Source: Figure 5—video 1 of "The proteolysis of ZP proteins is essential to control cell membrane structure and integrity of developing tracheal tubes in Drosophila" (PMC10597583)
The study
The authors use living and fixed Drosophila embryos to ask how the apical membrane of tracheal (airway) cells and the extracellular matrix inside the tube work together while the tubes elongate. They focus on two zona pellucida (ZP) domain proteins: Piopio (Pio), which is made with a transmembrane domain, and Dumpy (Dpy), a giant stretchable matrix protein.

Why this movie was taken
To follow both proteins live in a wild-type embryo. It shows the dorsal trunk, a main tracheal tube, from stage 16 (tube elongation) to mid stage 17 (airway maturation). Both proteins are tagged at their own genes: Dpy::eYFP is magenta, mCherry::Pio is green. Confocal time-lapse in four panels: top left, both colours over transmitted light, which shows the tracheal cells and lumen; top right, both colours; bottom left, Dpy alone; bottom right, Pio alone. The printed clock reads 000 min in the first frame and 200 min in the last; the caption gives 10 min between images. No scale bar is visible.

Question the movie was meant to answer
Where are Pio and Dpy in and around the tube, and does the position or amount of either change over time?

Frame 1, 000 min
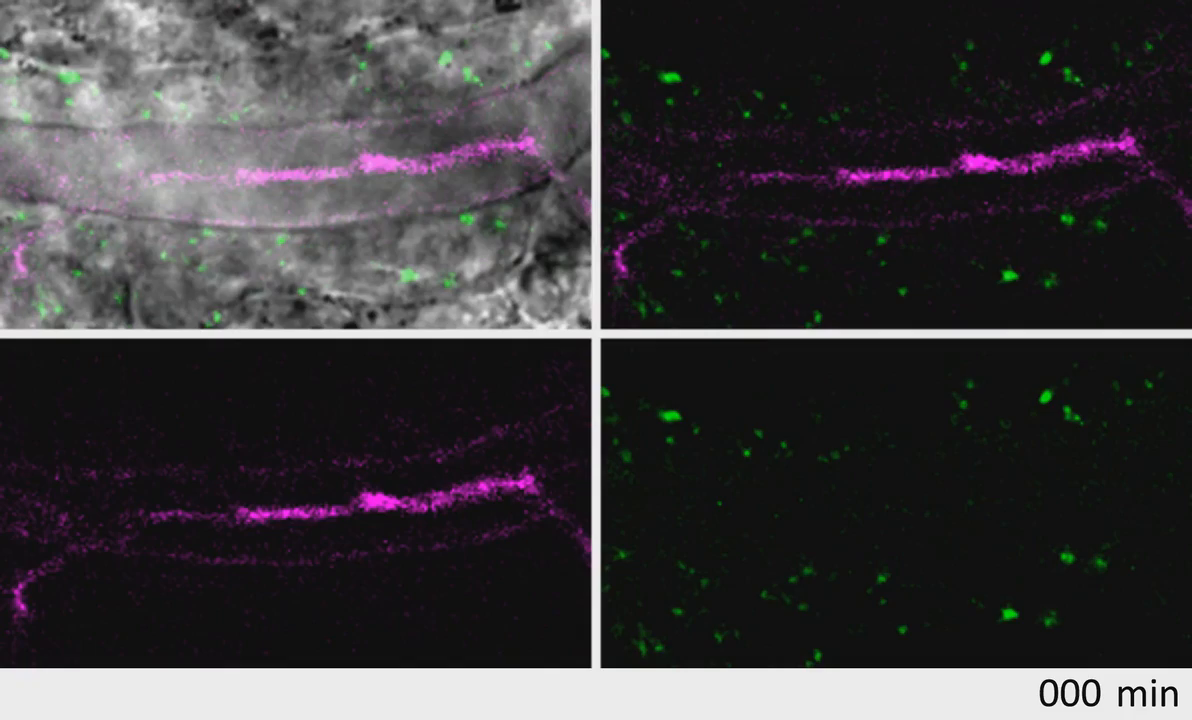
The dorsal trunk is a liquid-filled tube walled by a single layer of epithelial cells, whose apical membranes face the lumen. As the tube elongates, the cells enlarge these membranes while staying attached to a secreted apical matrix; in other work, this matrix includes a chitin cable that restrains length and keeps diameter even. Dpy, a giant elastic protein, probably helps carry the mechanical load, and Pio, made with a membrane anchor and a ZP domain that can support polymerisation, could link matrix to membrane. At maturation, tracheal cells normally clear luminal material and the tube fills with gas. The movie asks whether either protein relocates or changes in amount along the way.

At the start, the lumen is open and still holds matrix. Dpy forms a dense, uneven core along the lumen and a much fainter layer along both apical surfaces, and it continues into side branches. The core fades toward one end, perhaps because it leaves the focal plane. Pio appears mainly as scattered puncta outside the lumen, with no clear apical line or luminal cable. Some puncta are probably secretory or endocytic vesicles in tracheal cells, but others lie far enough away to belong to neighbouring tissue. Any Pio at the membrane or in the matrix is below what this frame can show.

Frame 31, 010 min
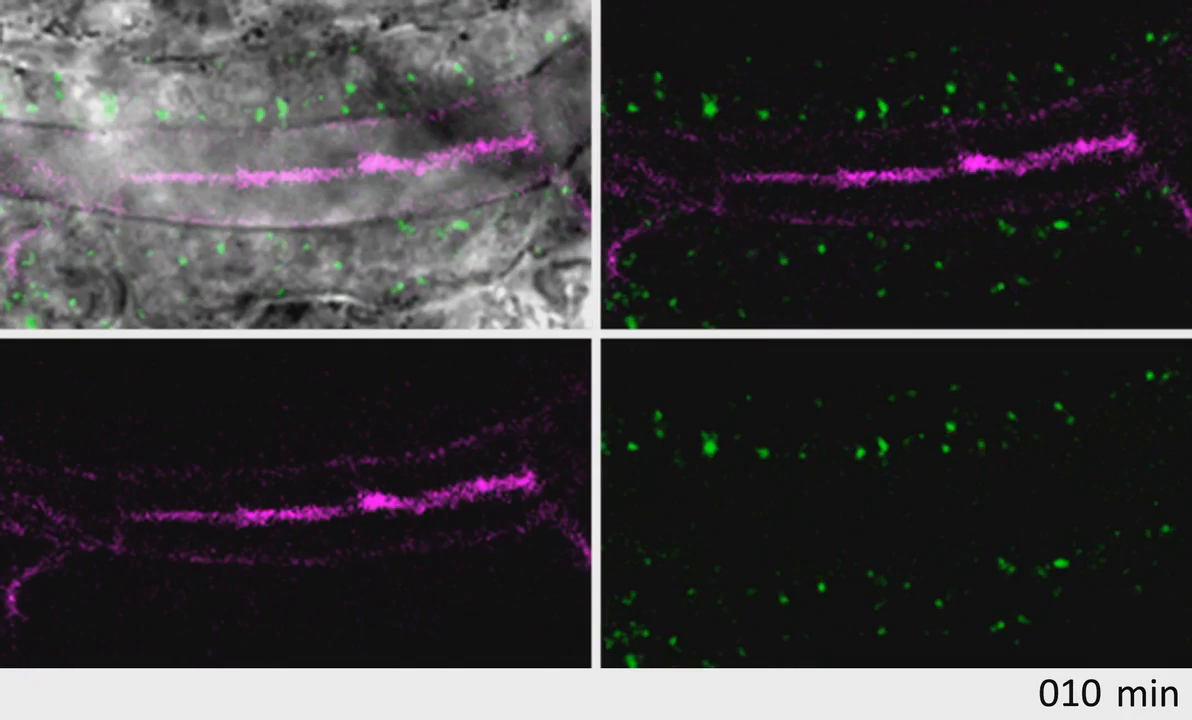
The two proteins behave very differently over these ten minutes. Dpy stays put as a matrix: its luminal core keeps the same thickened segments in the same places, and the thin layers along both apical surfaces persist. Persistence of these irregularities suggests a cohesive, slowly remodelled network rather than freely diffusing protein, although local exchange of Dpy molecules would not show here. The faint end of the core is traced slightly further, which fits the earlier idea that it lies partly out of focus.

Pio puncta, in contrast, have a largely new arrangement, and several now sit in the cell layer just outside one apical surface. This fits mobile vesicles in tracheal cells, perhaps carrying Pio to or from the apical membrane, but ten-minute sampling cannot follow individual puncta or give their direction, and a small focal shift could contribute. Pio still forms no clear apical line or luminal core. The lumen shows no obvious change in diameter or gas filling.

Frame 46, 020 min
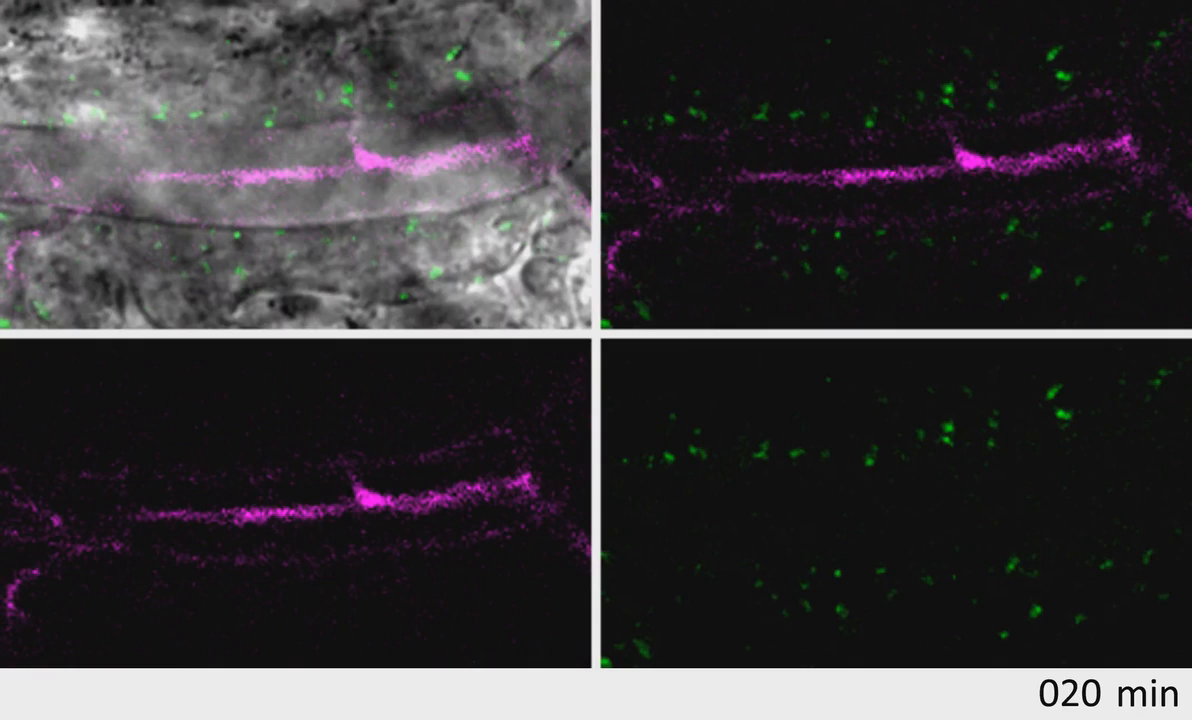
The Dpy matrix stays continuous but changes shape locally, as expected if the core is a deformable network that is also attached sideways. Its thickest knot has drawn into a compact wedge, and a strand only hinted at ten minutes ago now runs clearly from it to one apical surface. This could be a stretched tether between core and membrane-associated matrix, or Dpy continuing into the mouth of a side branch. Beyond the knot the core looks broader and less dense, so it may be loosening there. The transmitted-light texture has also shifted, so a change of focal plane could have revealed the strand and contributed to the fainter apical layers.

Pio puncta are again rearranged, and many look dimmer. They remain on the cellular side of the apical surfaces, several lined up close to one of them, which still fits vesicle traffic in tracheal cells. Neither the strand nor the knot shows detectable Pio, so this frame gives no direct evidence that Pio forms the link. The lumen keeps its diameter and remains free of gas.

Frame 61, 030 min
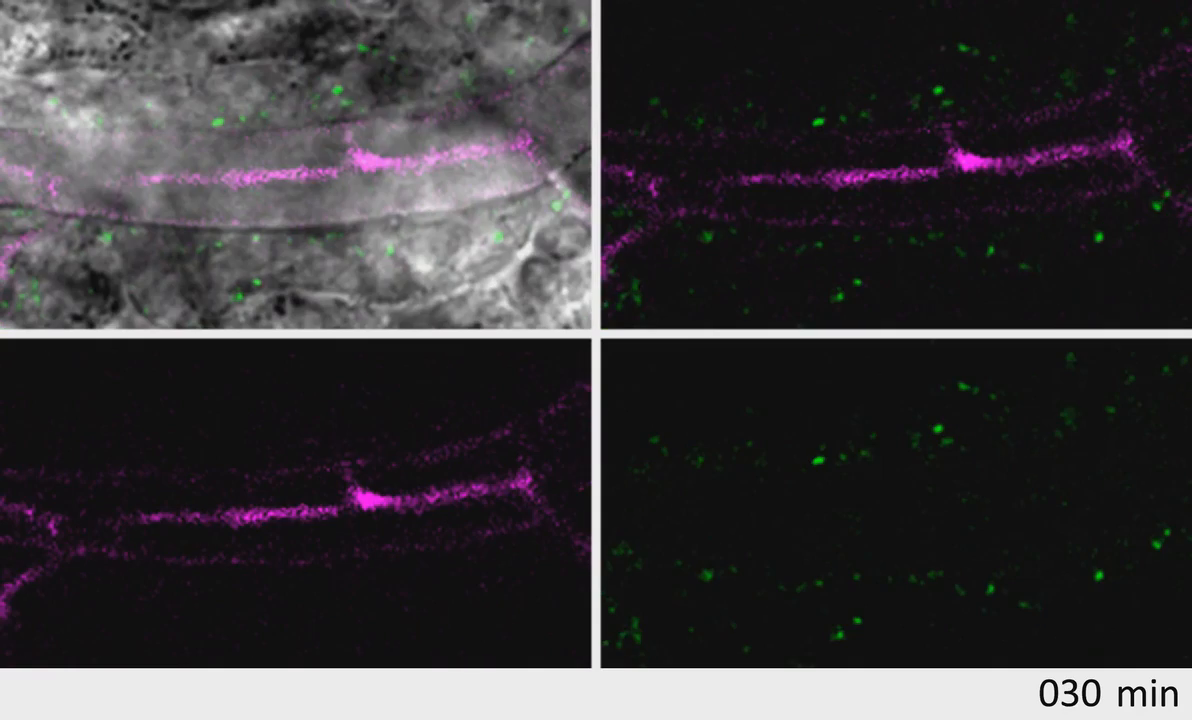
The Dpy matrix holds its new arrangement: the wedge-shaped knot and the strand from it to the apical surface persist, so the strand is a lasting connection rather than a passing fluctuation. Whether it is a tether or matrix entering a side branch remains open. The core beyond the knot looks no looser and perhaps slightly narrower, so the loosening I suggested at 20 min was probably not the start of progressive breakdown. The thin Dpy layers trace both apical surfaces somewhat more continuously, probably because more of each lies in focus; this is not clear evidence of new deposition.

Pio remains on the cellular side. Fewer puncta are bright, and their positions have changed again, but a row of small, faint ones runs just beneath one apical surface. These could be vesicles docking at or leaving the membrane. Pio still forms no continuous apical line or luminal core, and the lumen keeps its diameter, with no gas.

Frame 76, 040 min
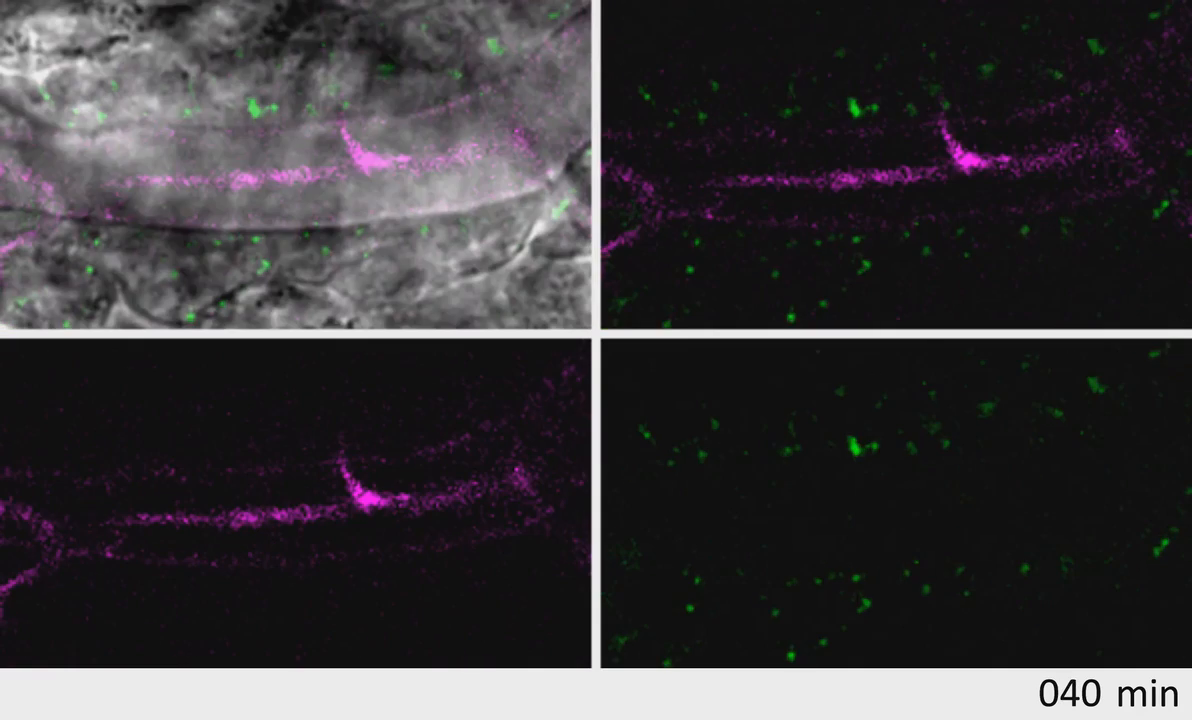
The Dpy core now shows its sideways connection at its fullest. The strand has become a dense, tapering arm that runs from the knot to the apical layer and, more faintly, a short way past it into the cell layer. An arm that crosses the apical surface fits matrix turning into a side branch better than a tether ending at the membrane, although no open branch mouth is visible here. The knot itself is slimmer. Matrix could have been drawn from the knot into the arm, but the changed tissue texture shows that the focal plane moved, which probably exposed more of the arm.

Beyond the knot, the core is dimmer and more granular. This revives the loosening idea from 20 min, but it reversed once before, so defocus is as likely as remodelling.

Pio puncta are again rearranged along both cell layers, and a larger, irregular cluster lies just outside the apical surface, perhaps vesicles grouped or fused. Neither arm nor core contains detectable Pio, and the lumen remains free of gas.

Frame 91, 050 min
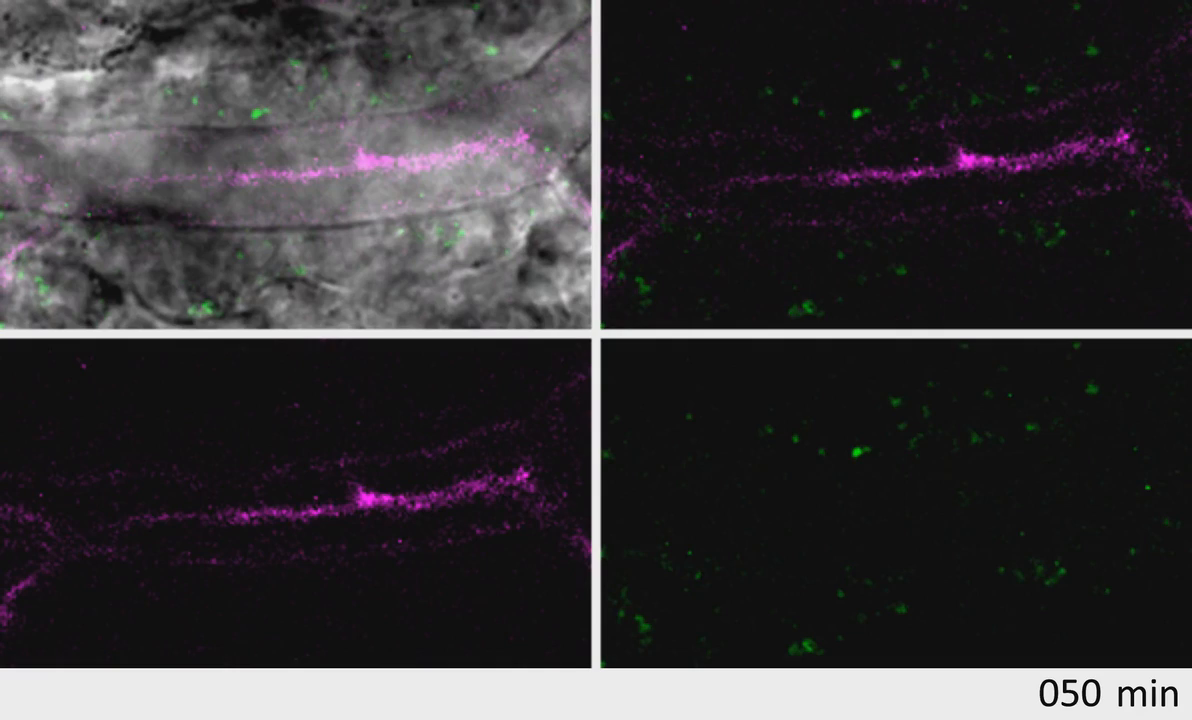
The Dpy core keeps its continuity, but its sideways arm is now only a short stub on the knot, with perhaps a faint trace beyond it. A stretched tether could have detached and recoiled into the knot. However, both lumen edges are sharper and the surrounding tissue looks different, so the optical section has probably moved and left much of the arm out of plane.

Beyond the knot, the core is dense again right up to its bright end, while the opposite stretch is thinner and fainter. This second reversal argues against progressive loosening and for a cohesive cable passing through focus. Both apical Dpy layers persist.

Pio puncta are mostly dimmer. A compact bright spot remains near the earlier cluster, while looser groups appear in tissue on the other side of the tube, some too far away to assign to tracheal cells. Pio still shows no luminal or continuous apical signal, and the lumen shows no gas filling.

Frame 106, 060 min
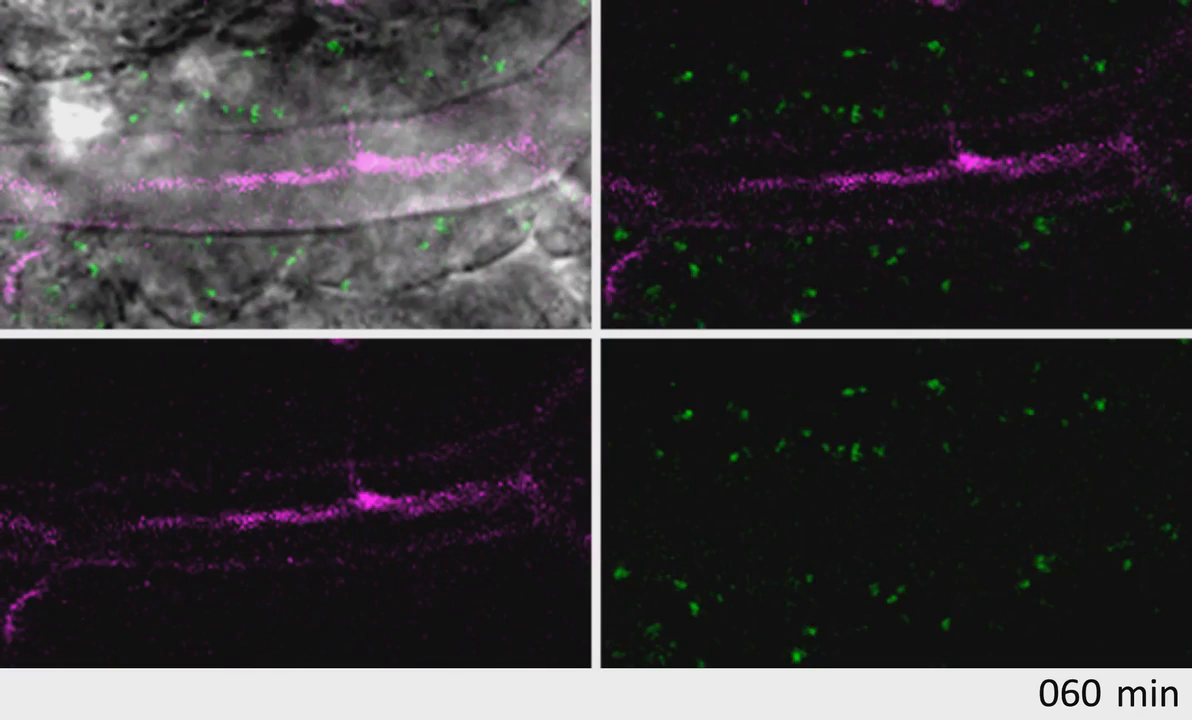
The Dpy core still has its sideways connection: a thin strand again runs from the knot to the apical surface, so the recoil I considered at 50 min is unlikely, and the arm had probably left the focal plane. As at 40 min, a faint Dpy line seems to continue past the apical surface. This favours matrix entering a side branch over a tether ending at the membrane, although the line is close to background. Another side branch, near one end of the tube, likewise holds a curved Dpy thread, clearer than before.

More Pio puncta are bright in both cell layers, including a short row just outside the apical surface near the strand. This could be a wave of vesicle traffic, but Pio brightness has fluctuated before, so it is not yet a trend. Pio still forms no luminal core or continuous apical line, and the lumen shows no gas filling; the new bright refractile patch lies mostly outside it.

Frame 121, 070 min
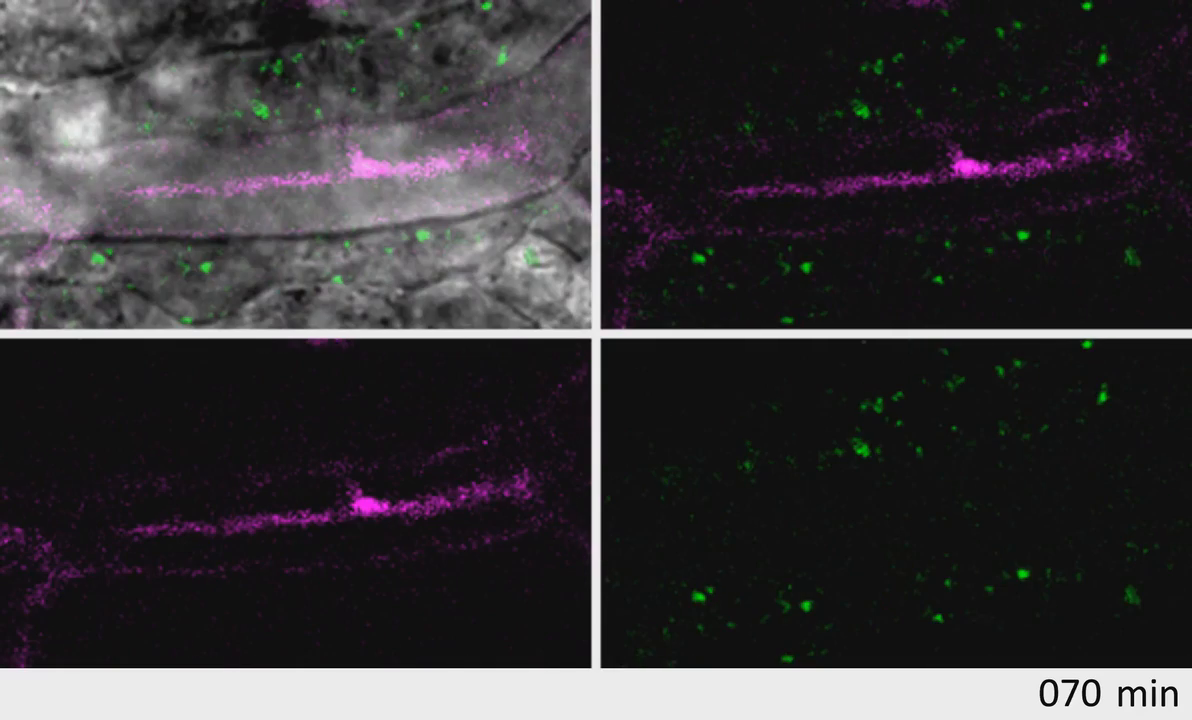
The Dpy network remains one continuous matrix through the trunk and into its side branch. At the branch near one end of the tube, the core and one apical layer now converge, and Dpy runs on into the branch as a straighter, more diffuse band. The curved thread seen at 60 min was probably another slice through this matrix, since the tissue and one lumen edge have changed focus again.

The core itself looks narrower and more even on that side of the knot, which could mean tension or reorganisation as the tube elongates, but a different section is as likely. The sideways strand is again a short stub, and the faint line beyond the apical surface is not visible, so the case for a side branch there rests on the 40 and 60 min frames.

Pio puncta have regrouped once more, with a few larger clusters in both cell layers and fewer bright spots overall. This argues against a growing wave of traffic. Pio still forms no luminal core, and no gas has appeared.

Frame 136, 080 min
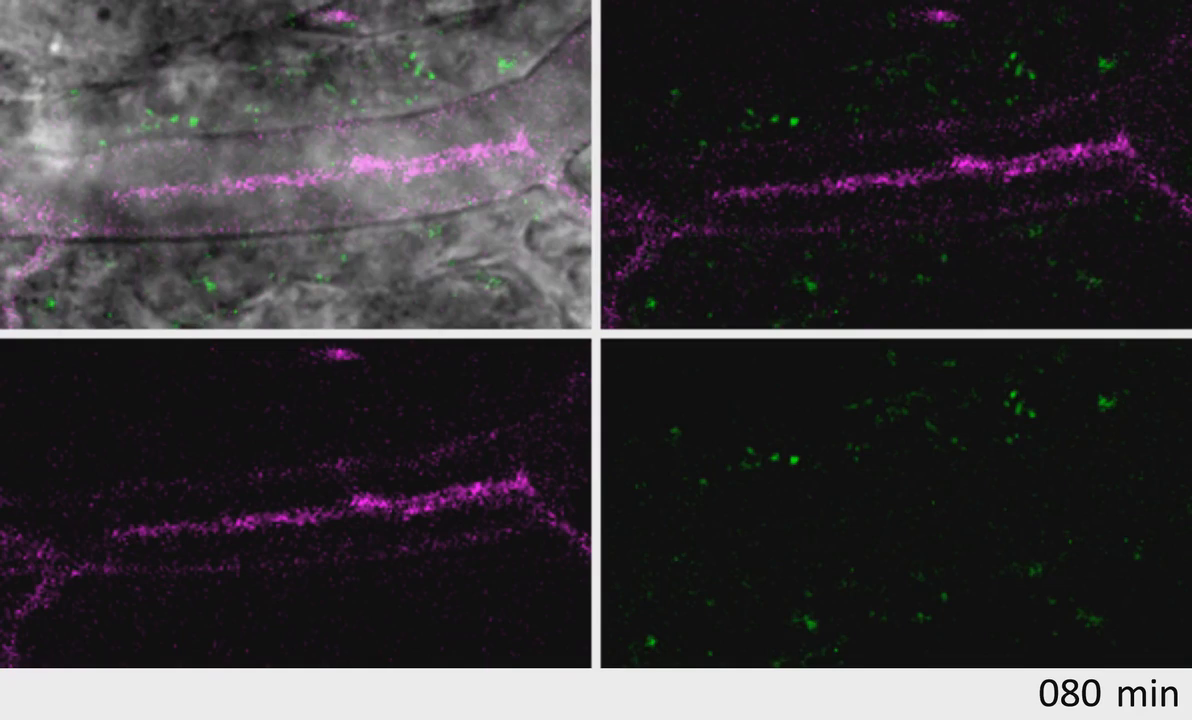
The Dpy core is now more even along the trunk: the dense knot has shrunk to a slight thickening, its sideways stub is gone, and the stretch beyond it is about as bright. Matrix may have been drawn out of the knot as the tube elongates, but the tissue has shifted and both lumen edges have refocused, so the densest part of the knot may simply lie outside this section. Continued loss of the knot in later frames would favour real remodelling.

At the end beyond the knot, Dpy now runs from near the core's tip into a second side branch, whose mouth is open in the tube wall. A faint trace was already there at 70 min, so this is probably existing matrix brought into view. It shows that trunk and branch matrix are closely connected at both ends of this segment.

Pio puncta are fewer and dimmer, with a short row just outside one apical surface. Pio still forms no luminal core, and no gas has appeared.

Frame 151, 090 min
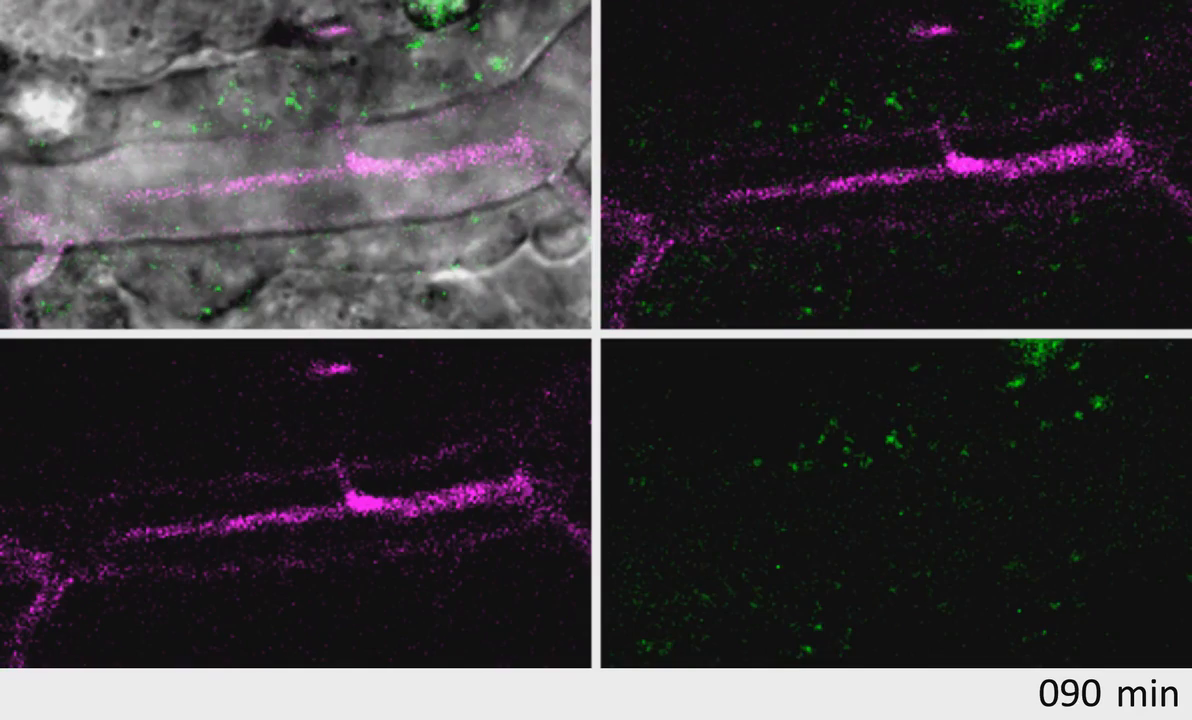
The Dpy core has kept its dense knot: it is again a compact wedge beyond which the core is thick, and a thin strand rises from it to the same apical surface. The shrinkage at 80 min was therefore mostly a different optical section, not matrix drawn out of the knot. The strand's repeated return at one site points to a stable attachment or branch entry. At one end of the segment, the side branch is now in sharper focus as an open tube with Dpy inside, confirming that its lumen shares the trunk's matrix.

Pio puncta have regrouped in the cell layer above one apical surface. Fine, weak Pio specks are also more widespread, a few of them within the lumen, which could be early released protein but is close to noise. The large bright Pio-channel patch lies well outside the tube on a dark, rounded body, so it may be autofluorescence or another tissue. Pio forms no luminal core, and no gas has appeared.

